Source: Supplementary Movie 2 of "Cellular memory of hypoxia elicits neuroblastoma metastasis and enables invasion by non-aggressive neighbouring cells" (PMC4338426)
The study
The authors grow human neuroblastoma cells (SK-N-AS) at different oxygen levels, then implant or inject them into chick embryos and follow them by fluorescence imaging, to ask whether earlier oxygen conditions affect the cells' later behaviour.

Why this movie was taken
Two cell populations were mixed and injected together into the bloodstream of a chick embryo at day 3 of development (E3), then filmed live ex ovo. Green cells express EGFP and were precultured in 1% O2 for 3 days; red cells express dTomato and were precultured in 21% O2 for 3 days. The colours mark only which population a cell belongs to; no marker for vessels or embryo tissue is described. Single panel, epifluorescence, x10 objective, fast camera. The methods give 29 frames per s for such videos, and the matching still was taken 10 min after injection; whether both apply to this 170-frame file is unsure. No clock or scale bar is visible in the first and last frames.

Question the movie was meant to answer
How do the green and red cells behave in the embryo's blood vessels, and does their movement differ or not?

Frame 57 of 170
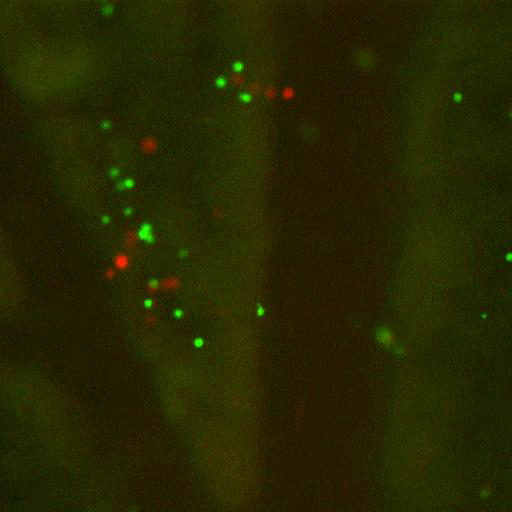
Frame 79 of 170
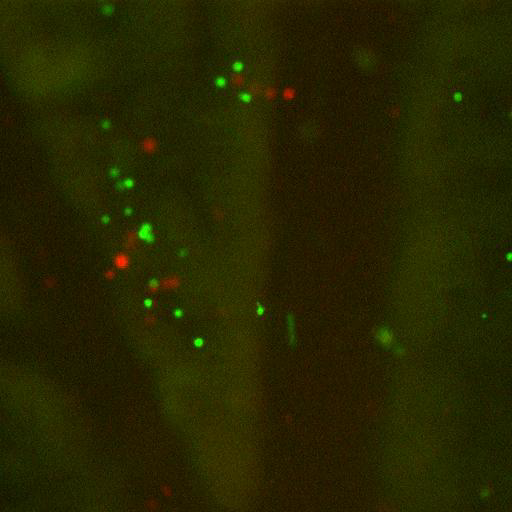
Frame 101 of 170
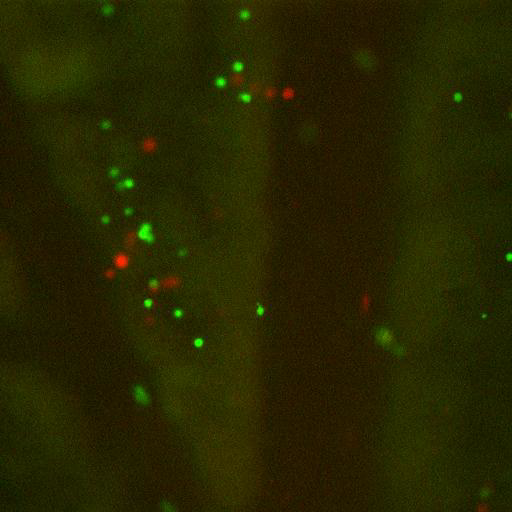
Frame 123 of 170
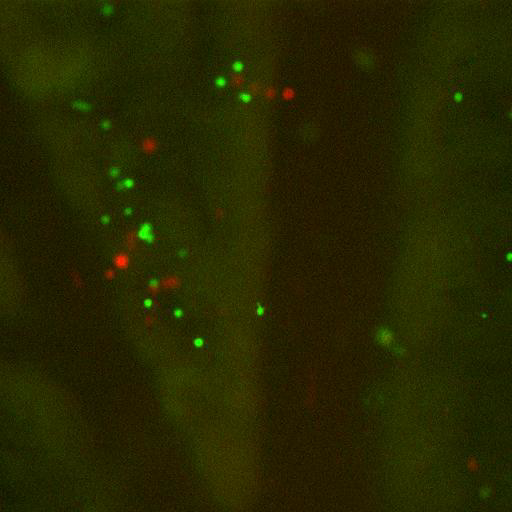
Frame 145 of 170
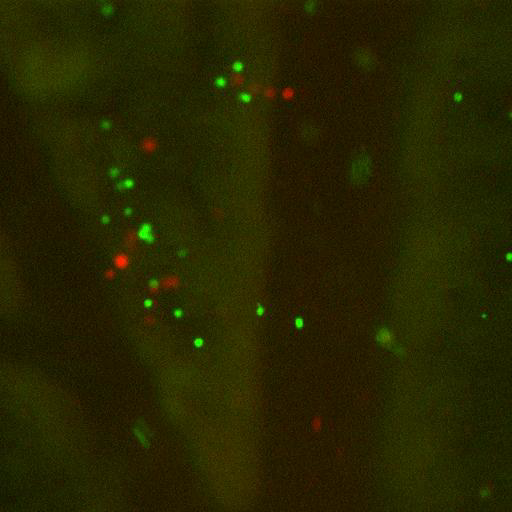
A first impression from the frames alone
An EGFP cell crosses from one large branch to the other through an unseen small vessel. Seen: one EGFP cell leaves the wide vessel near frames 92-97, almost halts around 101-107, then crosses the wedge (112, 116, 121, 123) and is gone by 126. Its steps follow the EGFP beat. Inference: a perfusable connection joins the two branches, and its net flow implies lower pressure at the far end. That is odd for two equal daughters of one artery. The branches may have unequal resistance, or the plexus may still be remodelling. The cell also passes a site rich in fixed cells without stopping, so small-vessel entry and arrest are separable. The connecting vessel itself is not visible.

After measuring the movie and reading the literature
Tumour cell drifts between two vessel branches
One green tumour cell leaves a large pulsing vessel of a chick embryo, hesitates for about one heartbeat, then winds across to the edge of the neighbouring branch, most simply because blood flow carries it through the small-vessel mesh that normally lies between large vessels at this age.

What could not be tested comes first. There is no dye, no depth and no second crossing, so a continuous vessel, its joining of the left branch and the pressure behind it are inferred. Everything below rests on 1 cell in 1 movie.

The early chick yolk sac carries large branching vessels with a mesh of small vessels between them. Here two large vessels diverge, and tumour cells stream along both, pulsing about every nine frames.

The reported crossing is real. One green cell rides the left edge of the wide vessel from frame 73, turns out at frames 95-97, almost stops at frames 103-105, then winds across the wedge to the margin of the left branch at frame 125. It is found in every frame, no other green object comes within 107 px after it leaves the vessel, and fixed cells do not drift. It is not a chain of different cells.

Passive carriage is the simplest cause. Its steps in the wedge are periodic at the heartbeat (p=0.025, n=27), with surges at frames 114-116 and 123-125. One result goes against this: the surge due at frames 105-107 is nearly absent, so the match over the whole path is only moderate (r=0.43). The cell then sits where its path bends sharply. Slow flow at a junction explains this most simply, but brief adhesion is not excluded. A red normoxic cell at lower right also creeps, backs up and surges.

The first reader called the vessel invisible. A dark furrow lies under the last third of the path, darker than all 409 shifted copies, but there is none under the middle. Paper Fig. 4a and 4c shows such a mesh.

The supposed oddity, flow toward an equal twin, rests on a wrong premise. The left branch is narrower (about 86 against 127 px) and its cells move faster (34.4 against 23.9 px per frame, intervals not overlapping). Pressure should therefore fall faster there, roughly threefold by a crude estimate.

The claim that entry and arrest are separable is not supported: the cell passes 16-26 px from lodged green cells, with no sign that they share its vessel.

The paper uses the movie only for a speed comparison and does not mention the event. PMC4019654, opened, already describes small connecting segments and unequal flow in this network. What remains new is one tumour cell seen taking such a route: a clean example of ordinary transit, of low interest.

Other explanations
1. Different cells at different depths stitched together: under 2%. Against: found in every frame, no competitor within 107 px, steady size.
2. A small vessel that passes over, under or beside the left branch and drains elsewhere: about 25%. For: the cell leaves the image at the margin, depth is unknown, final heading is down-left. Against: the furrow runs toward the branch margin.
3. The pause is brief adhesion (of any cause): about 12%; adhesion special to 1% O2 cells cannot be tested with 1 cell. For: the surge due at f105-107 is damped while cells in the large vessels move 37-72 px/frame (wide; only 1-2 cells per frame) and 54-71 (left). Against: the pause is where the path turns sharply, the cell is round, and a 21% O2 red cell at lower right also nearly stops more than once.
4. Active migration: under 1%; tens of px per frame.
5. Stage drift or repeated frames: excluded.

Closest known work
Nearest: PMC4019654 (opened, passages), in ovo micro-PIV of the chick vitelline network at HH13+-17+. It says a capillary plexus remodels into a tree, new small segments connect existing vessels and tend to run away from the main flow direction, vessels disconnect or merge, and vessels of similar diameter can differ by an order of magnitude in velocity. Same: tissue, age, connecting segments, unequal flow. Left as new: only that one tumour cell is seen taking such a route.
PMC4338426 (source, opened): same field and cells; shows the mesh and lodged cells; no crossing described.
PMC6303259 (opened, passages): capillary mesh and flow near arterioles in the later chick CAM; different membrane and age.
PMC7478591 (opened, search words gave no match): quail yolk-sac remodelling with flow measurement.
PMC8222393 (abstract only): flow profiles permissive for tumour-cell arrest.

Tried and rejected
Other cells crossing the wedge: none in either colour. Identity swap: rejected. Phase delay between branches as the driver: both large vessels peak at the same phase, no delay resolved. Furrow along the whole path: present only at x<146. Edge-lane cells always divert: no. Beat-locking across the pause: weak, though significant over the whole wedge path against autocorrelated surrogates. Time base: at 29 frames/s a 9-frame beat is about 193 per min, against 48-109 per min in the younger embryos of PMC4019654, so no speeds in um/s are given. Green-red difference in crossing: not testable with 1 cell.

